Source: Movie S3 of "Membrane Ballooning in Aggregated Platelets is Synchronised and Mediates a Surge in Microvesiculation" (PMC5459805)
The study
The authors film living human platelets settling and aggregating on coated glass, using spinning-disc confocal microscopy at 25 °C. They follow platelet shape, cytosolic calcium and procoagulant activity, and test which signals control shape changes in aggregates.

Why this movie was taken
It tests platelets on a fibrinogen-coated surface instead of collagen. The platelets are in platelet-rich plasma with calcium added back (4.5 mM CaCl2), a condition in which thrombin can be generated. No blocking dose of annexin-V is present; a companion movie shows the same set-up with 2% annexin-V, which covers exposed phosphatidylserine. Platelets are loaded with the calcium dye Fluo-4 (green, brighter when cytosolic calcium rises). The frames shown are a single green panel, with no printed clock or scale bar. The frame interval and total duration are not stated for this movie.

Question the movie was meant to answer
How do the shape, grouping and calcium signal of platelets in recalcified plasma change over time on fibrinogen, and how do neighbouring platelets compare in timing?

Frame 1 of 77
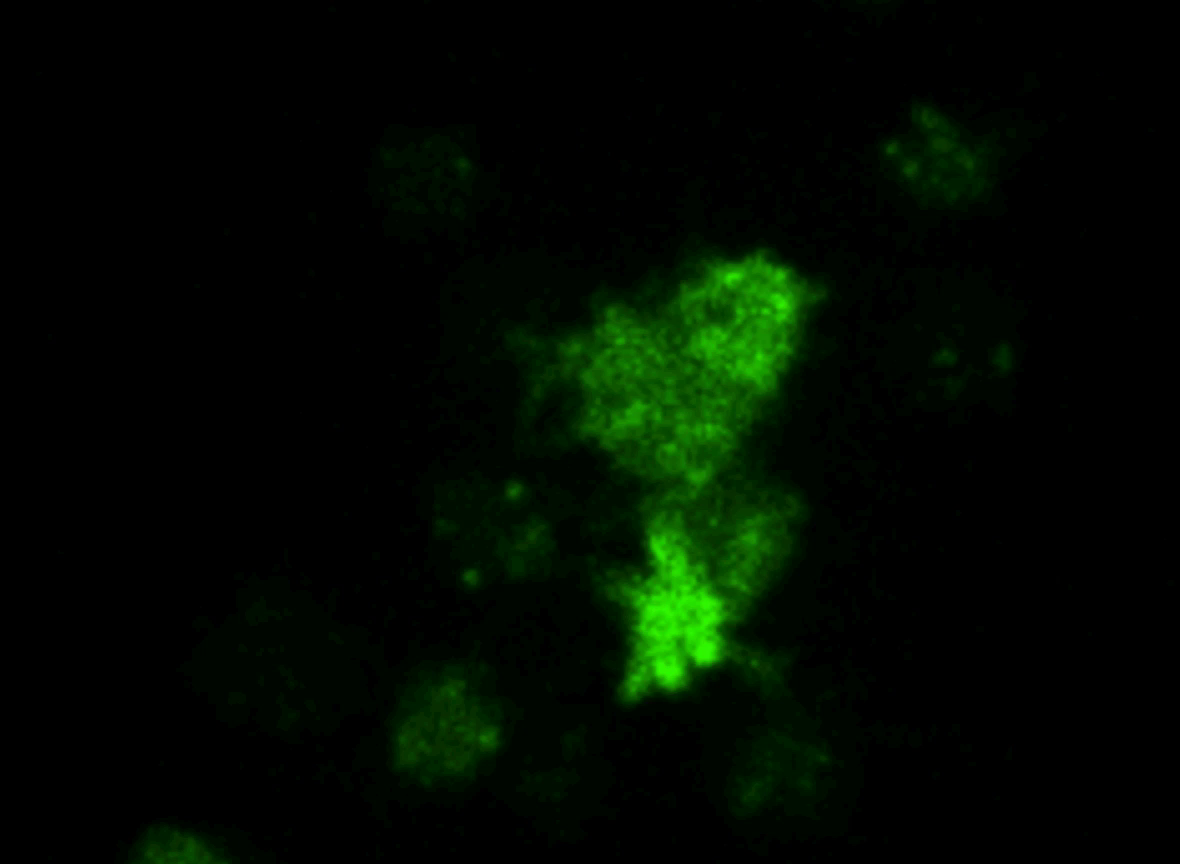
Human platelets are settling onto fibrinogen, which they grip through the integrin αIIbβ3; plasma fibrinogen can also bridge that receptor between neighbouring cells, building aggregates. From other work, integrin engagement and soluble agonists raise cytosolic calcium by releasing it from the dense tubular system and opening entry channels, and calcium in turn drives actomyosin contraction, secretion and further integrin activation. In recalcified plasma, thrombin can form and signal through PAR1 and PAR4. If calcium stays high, the scramblase TMEM16F can expose phosphatidylserine, a surface on which clotting factors make more thrombin. With no annexin-V covering that lipid, this loop is free to run, so the movie asks whether neighbours switch together or one by one.

Already the platelets differ. A small central cluster has formed, and its lower member carries the strongest Fluo-4 signal and has a jagged, angular outline with short projections, as expected of an activated, adherent cell. The cells above it are moderately bright with ragged margins. Scattered single platelets are mostly dim and rounded, probably near resting calcium; their bright specks may be dye held in organelles. Because Fluo-4 is not ratiometric, cell thickness and loading also affect brightness, so one frame cannot separate a calcium spike from a sustained rise.

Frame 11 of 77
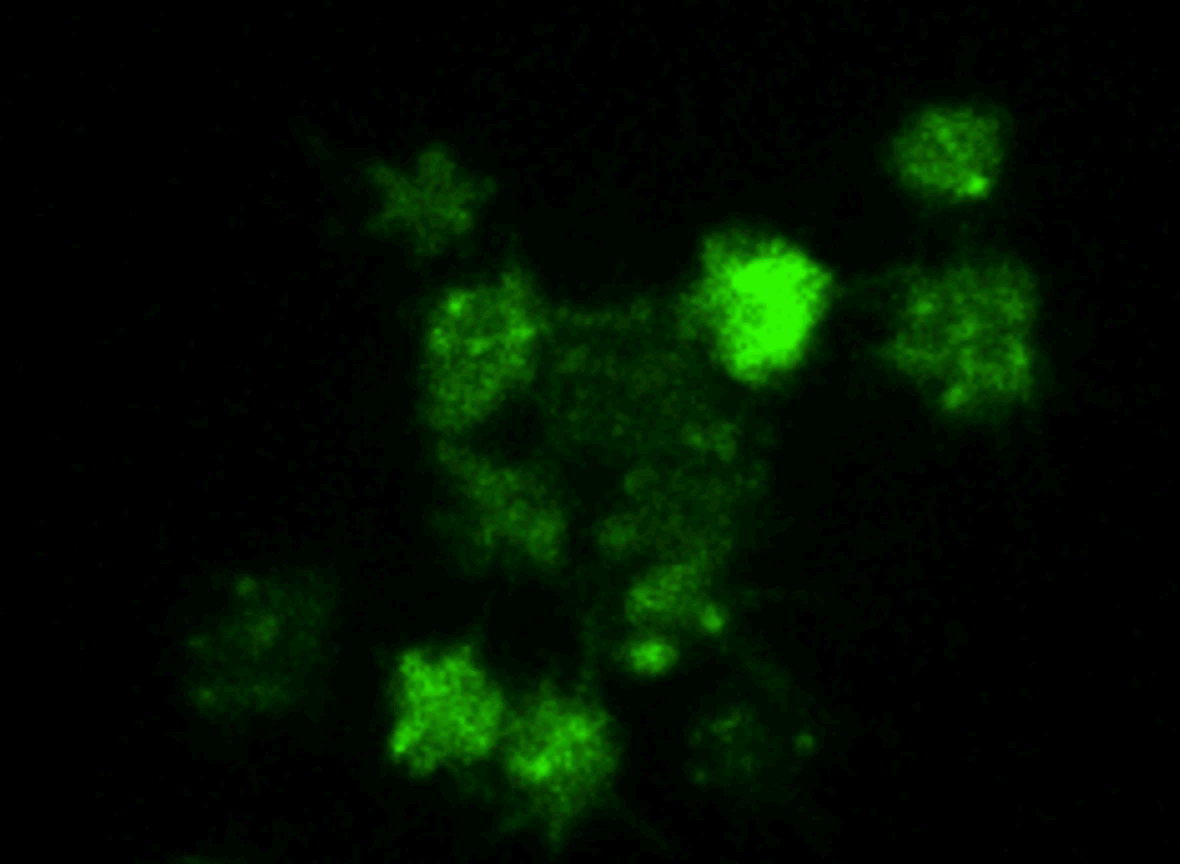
The platelets are firing brief, repeated calcium spikes, and most of them keep their own schedule. The lower cluster member was caught in such a spike: its Fluo-4 signal fell within a few frames and stayed modest. Of two touching platelets below the cluster, one peaked first and its partner followed as it dimmed. The lone cell at the upper right has risen, fallen and risen again, while the upper cluster cell dipped and is now brightest. One pair is an exception: on the cluster's left flank, the upper-left cell and the platelet below it brightened in the same frames, three times over. Several platelets that began dim have since spiked, so they were responsive from the start.

Such spikes usually reflect IP3-triggered release from the dense tubular system, then SERCA reuptake and extrusion. The staggered timing elsewhere argues against one shared trigger setting the pace, although released ADP or thromboxane could raise everyone's excitability and might locally align that left-flank pair.

Several platelets now have star-shaped outlines with fine filopodia, fitting actin-driven adhesion to fibrinogen. The central cells are dimmer, from lower calcium or thinning by spreading. No cell shows the sustained rise and ballooning typical of procoagulant conversion.

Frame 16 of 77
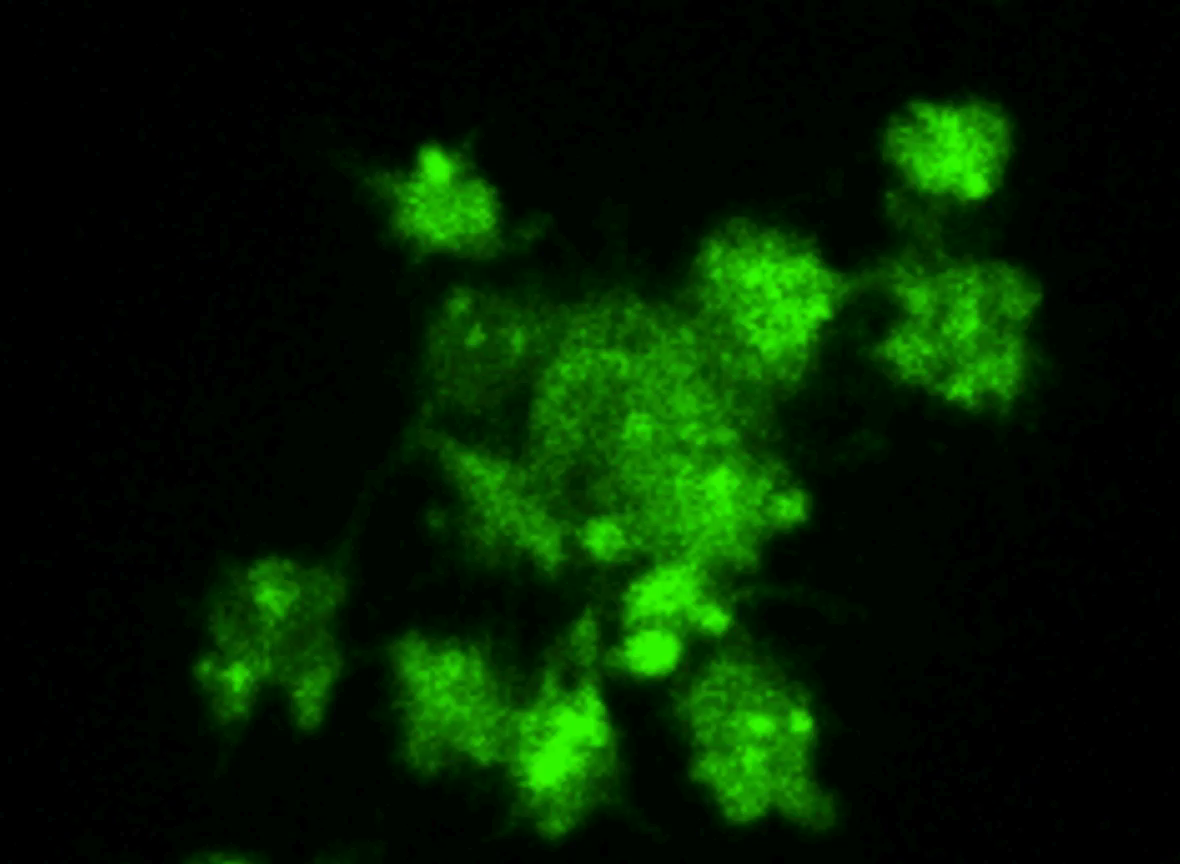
More platelets now hold raised calcium at the same time, and a few briefly peak together, though most still enter their spikes separately. The lower-left platelet, the wedge-shaped cell on the cluster's left flank and the cell just above it flare in the same frame and then fade; the last two had already been brightening in step. The lower-right platelet stays dim until after that, then brightens. Fluo-4 in the central, well-spread cells rises first at their lower right and then toward the upper left. This quick recovery means the centre was dim largely because calcium was low, not only because spreading had thinned the cells.

The shared rise probably reflects growing agonist exposure, from released ADP, thromboxane or early thrombin. The left-flank pair may also signal to each other over their short separation, while the rest follow separate store-release cycles; these frames cannot say which agonist acts.

The upper-left star-shaped platelet becomes more compact as it brightens, and the lower-left platelet's edge becomes deeply notched, fitting local actomyosin contraction or retraction. Small round bodies below the centre brighten, but no platelet has clearly ballooned.

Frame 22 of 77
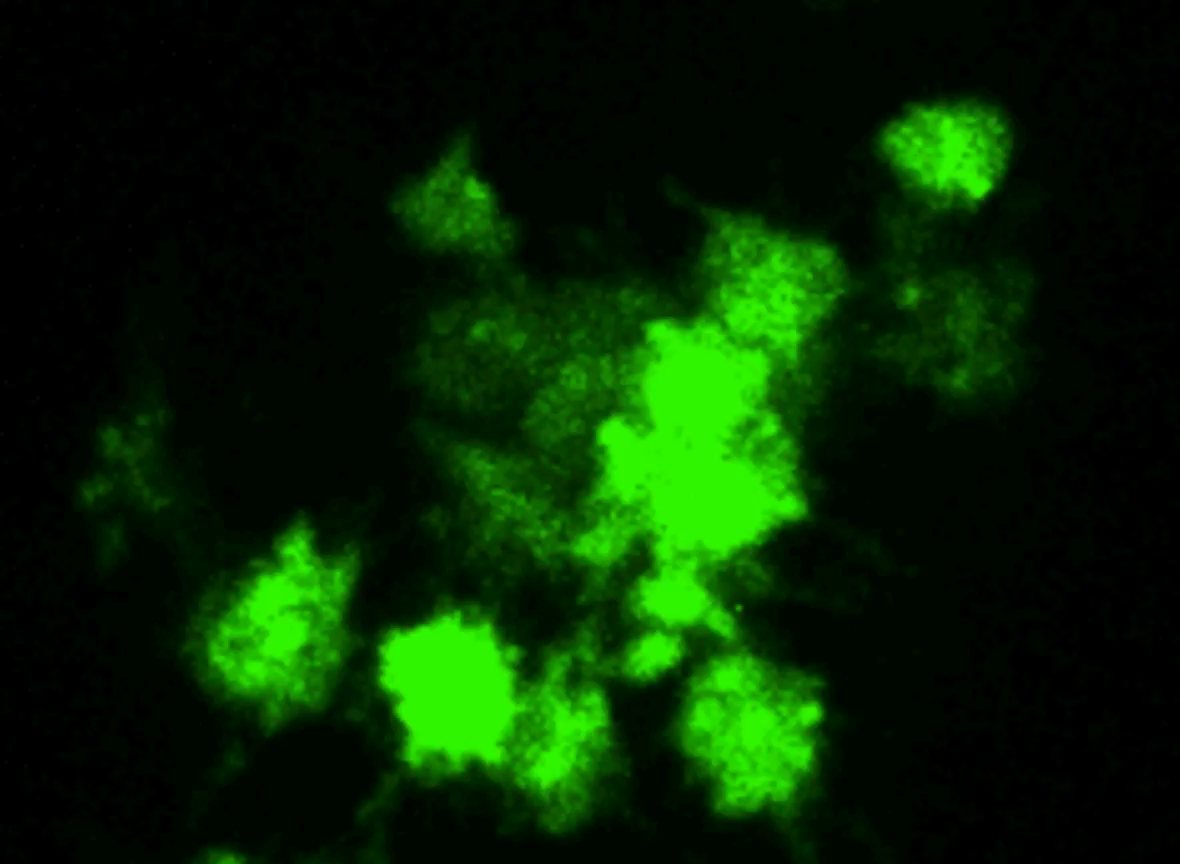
The platelets are now firing larger calcium spikes, still on separate schedules. In the centre, the lower platelet flares, falls back, then saturates again one step after the platelet above it. The earlier spread of signal across the centre was therefore probably overlapping cells firing separately, not one advancing wave. The second, near-joint flare may reflect local ADP or thromboxane, but the two cells' order reverses between bouts, and chance overlap is possible.

In the touching pair below, the left platelet jumps to saturation and stays there for two frames while its partner fades, so contact alone does not force synchrony. Stronger agonist drive, perhaps early thrombin, with added calcium entry could explain the larger responses. The upper-left platelet and upper cluster cell peak and then drop, so clearance still works.

The lower-left platelet has filled in its notches, so that retraction was reversible. A dim, ragged platelet has appeared at the far left. The left pair member looks compact, but two frames cannot establish sustained calcium or procoagulant conversion.

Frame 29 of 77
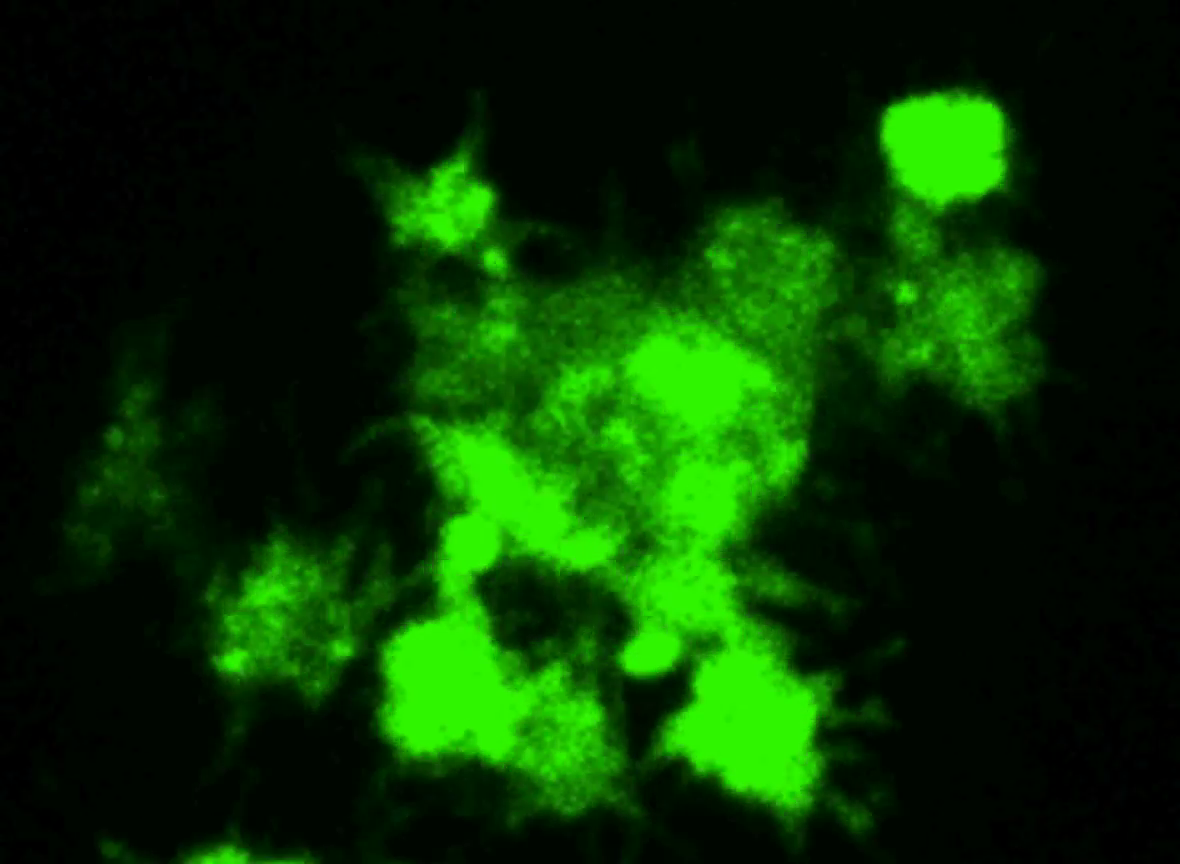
One platelet now appears to have left the spiking pattern. The left member of the touching pair has kept Fluo-4 saturated throughout, while its jagged margin has smoothed. Early in this interval it pushed out a short protrusion that quickly became a smooth, bright sphere; a bright neck joins the two again now, so the sphere is probably a bleb on a stalk rather than a shed vesicle. Calcium entry is probably outrunning clearance; in other work, thrombin-stimulated platelets pass from spikes to high sustained calcium as they become procoagulant, and very high calcium activates TMEM16F and calpain (PMC8608364). Calpain may loosen membrane from cortex and favour ballooning. This is the first good candidate for procoagulant conversion, but no marker shows phosphatidylserine.

Its touching partner stays dimmer, so conversion is not simply passed on by contact. The lone upper-right platelet dipped, then rose to saturation and rounded up, perhaps following. The lower-right platelet dipped as well, then jumped to saturation and has held it for three frames, still bearing filopodia. Elsewhere spiking continues: the upper cluster cell peaked and fell, and the wedge-shaped cell has only just flared.

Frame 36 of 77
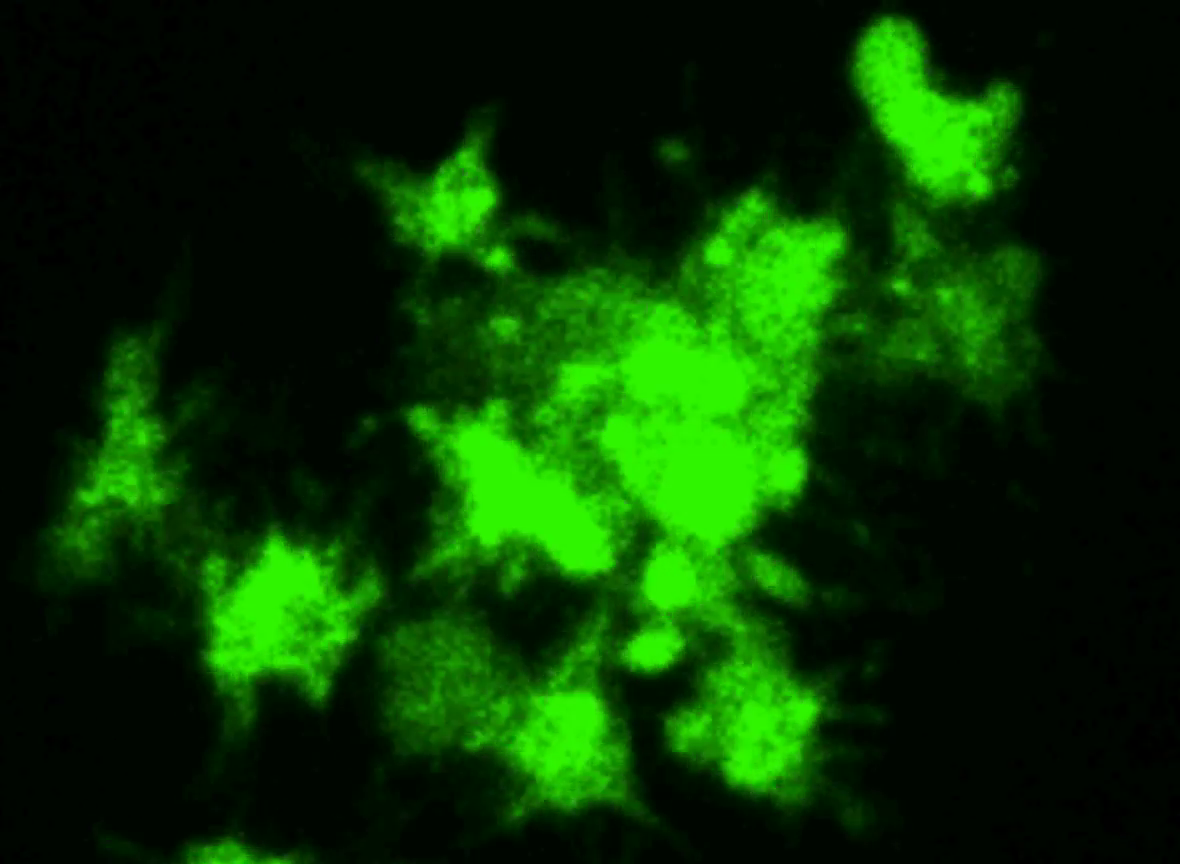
The first conversion candidate has lost most of its Fluo-4 signal. The left member of the touching pair fades over several frames to a dim, smooth, nearly round body without filopodia, unlike the abrupt drops after spikes. Calcium may finally have been cleared, but a ballooned platelet could also dim as it thins or leaks dye. Its bleb's neck disappeared early on; the sphere stayed against the wedge-shaped cell, then became indistinguishable from it, so it probably detached. The partner flares briefly while this platelet is still saturated, falls back, and flares again as it dims, so it keeps its own spiking rhythm beside a converted neighbour.

The lone upper-right platelet stays bright and pushes out a blunt, smooth lobe, probably pressure-driven blebbing under sustained calcium, making it the next candidate. The lower-right platelet instead falls from saturation and keeps its filopodia, so it has recovered. The two central cells still alternate flares, while the wedge-shaped cell dips, then holds saturation. Neighbours therefore share an increasingly stimulating environment but cross into prolonged signalling individually.

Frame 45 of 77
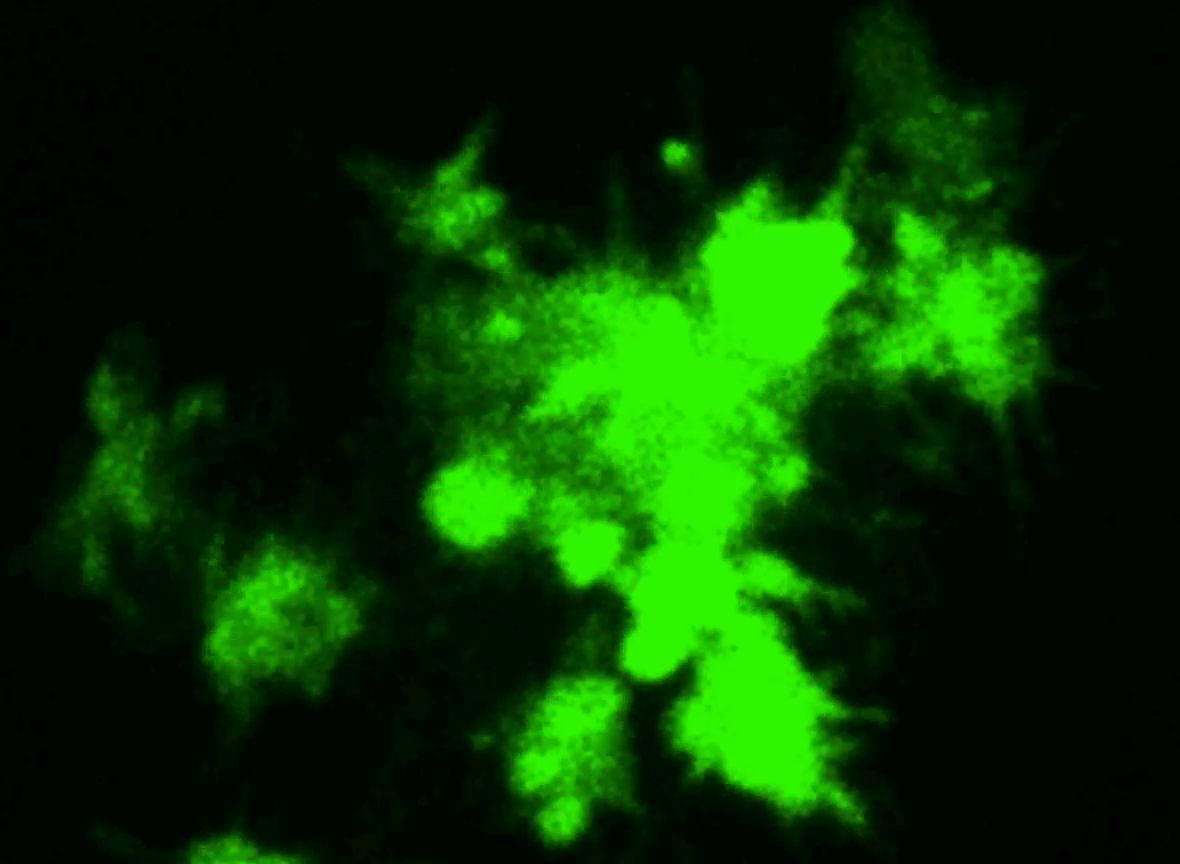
A second platelet has now crossed from spiking into ballooning. The wedge-shaped cell, which had held Fluo-4 saturated, swells at its outer end, loses its jagged margin and becomes a smooth sphere, with a smaller bright rounded body remaining toward the cluster. Sustained calcium has probably weakened membrane–cortex attachment, letting pressure inflate the membrane; phosphatidylserine exposure is likely but unmarked.

The first candidate disappears early, soon after dimming, which favours dye leakage or rupture over calcium recovery, although detachment is possible. The upper-right platelet fades more gradually but keeps its blunt lobe, so it may be following the same late course. The first candidate's touching partner flares with filopodia intact, then dims, loses most of them and shows a small rounded bleb, lagging its neighbour.

The upper cluster cell now stays saturated rather than falling back, while the lower-right platelet flares again with filopodia intact and the upper-left star spikes and recovers. Conversion thus continues cell by cell, alongside still-spiking neighbours.

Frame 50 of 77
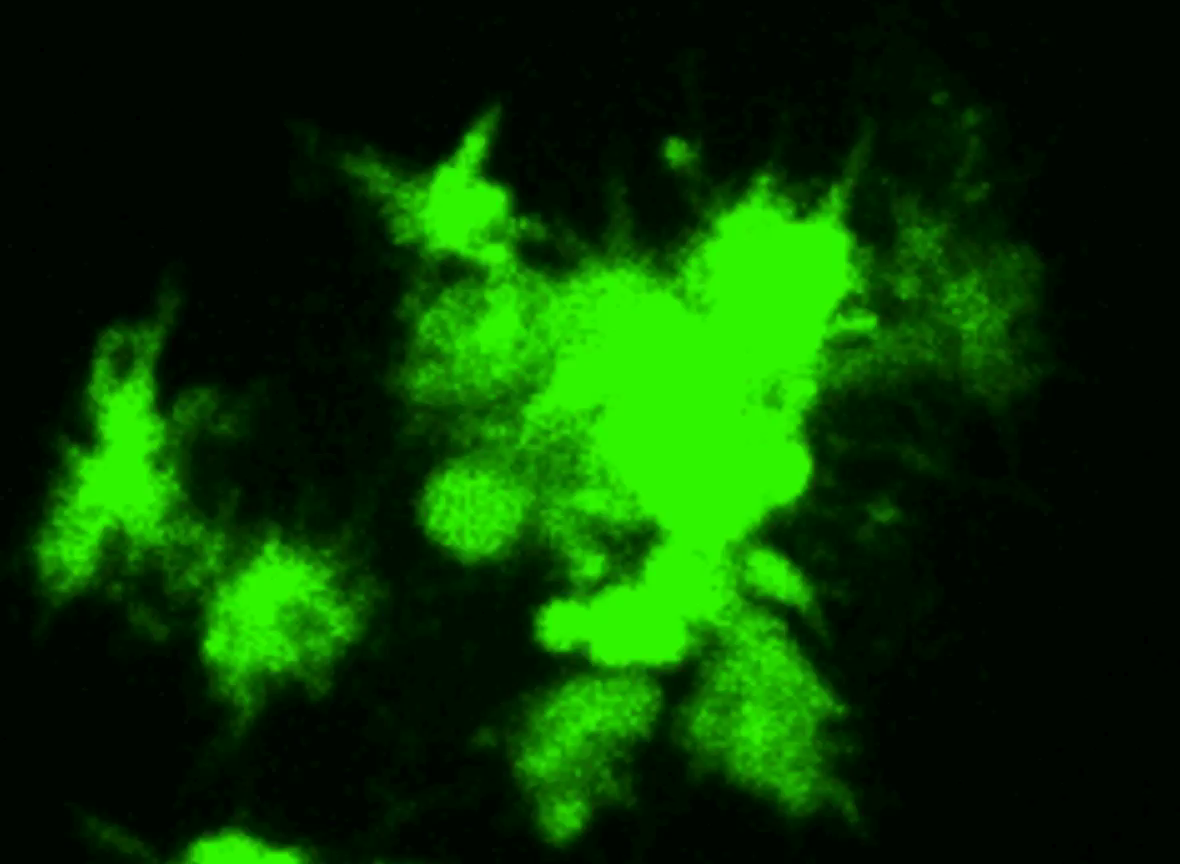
Blebbing has now reached the cluster's lower end, while the earlier balloon starts to fade. The cell at that end keeps Fluo-4 saturated as its blunt lobe swells sideways into a broad, smooth bulge; a small sphere brightens beside it and ends up touching or joined to it. Sustained calcium probably weakens the cortex, and pressure then inflates the freed membrane. A smooth bulge also enlarges on the right side of the centre, where the cells dip and then saturate together; overlapping signals hide whose bleb it is.

The wedge-derived sphere dims but keeps its size and outline, so shrinkage does not explain the fading; dye leakage or calcium clearance could. The upper-right platelet is nearly invisible apart from specks, repeating the first candidate's fade.

Recovery persists alongside this: the platelet just below it and the lower-right one drop abruptly without ballooning. The upper-left star peaks and eases, whereas the far-left platelet climbs steadily and keeps its projections. The upper cluster cell stays saturated yet retains filopodia, so prolonged high calcium does not immediately produce ballooning.

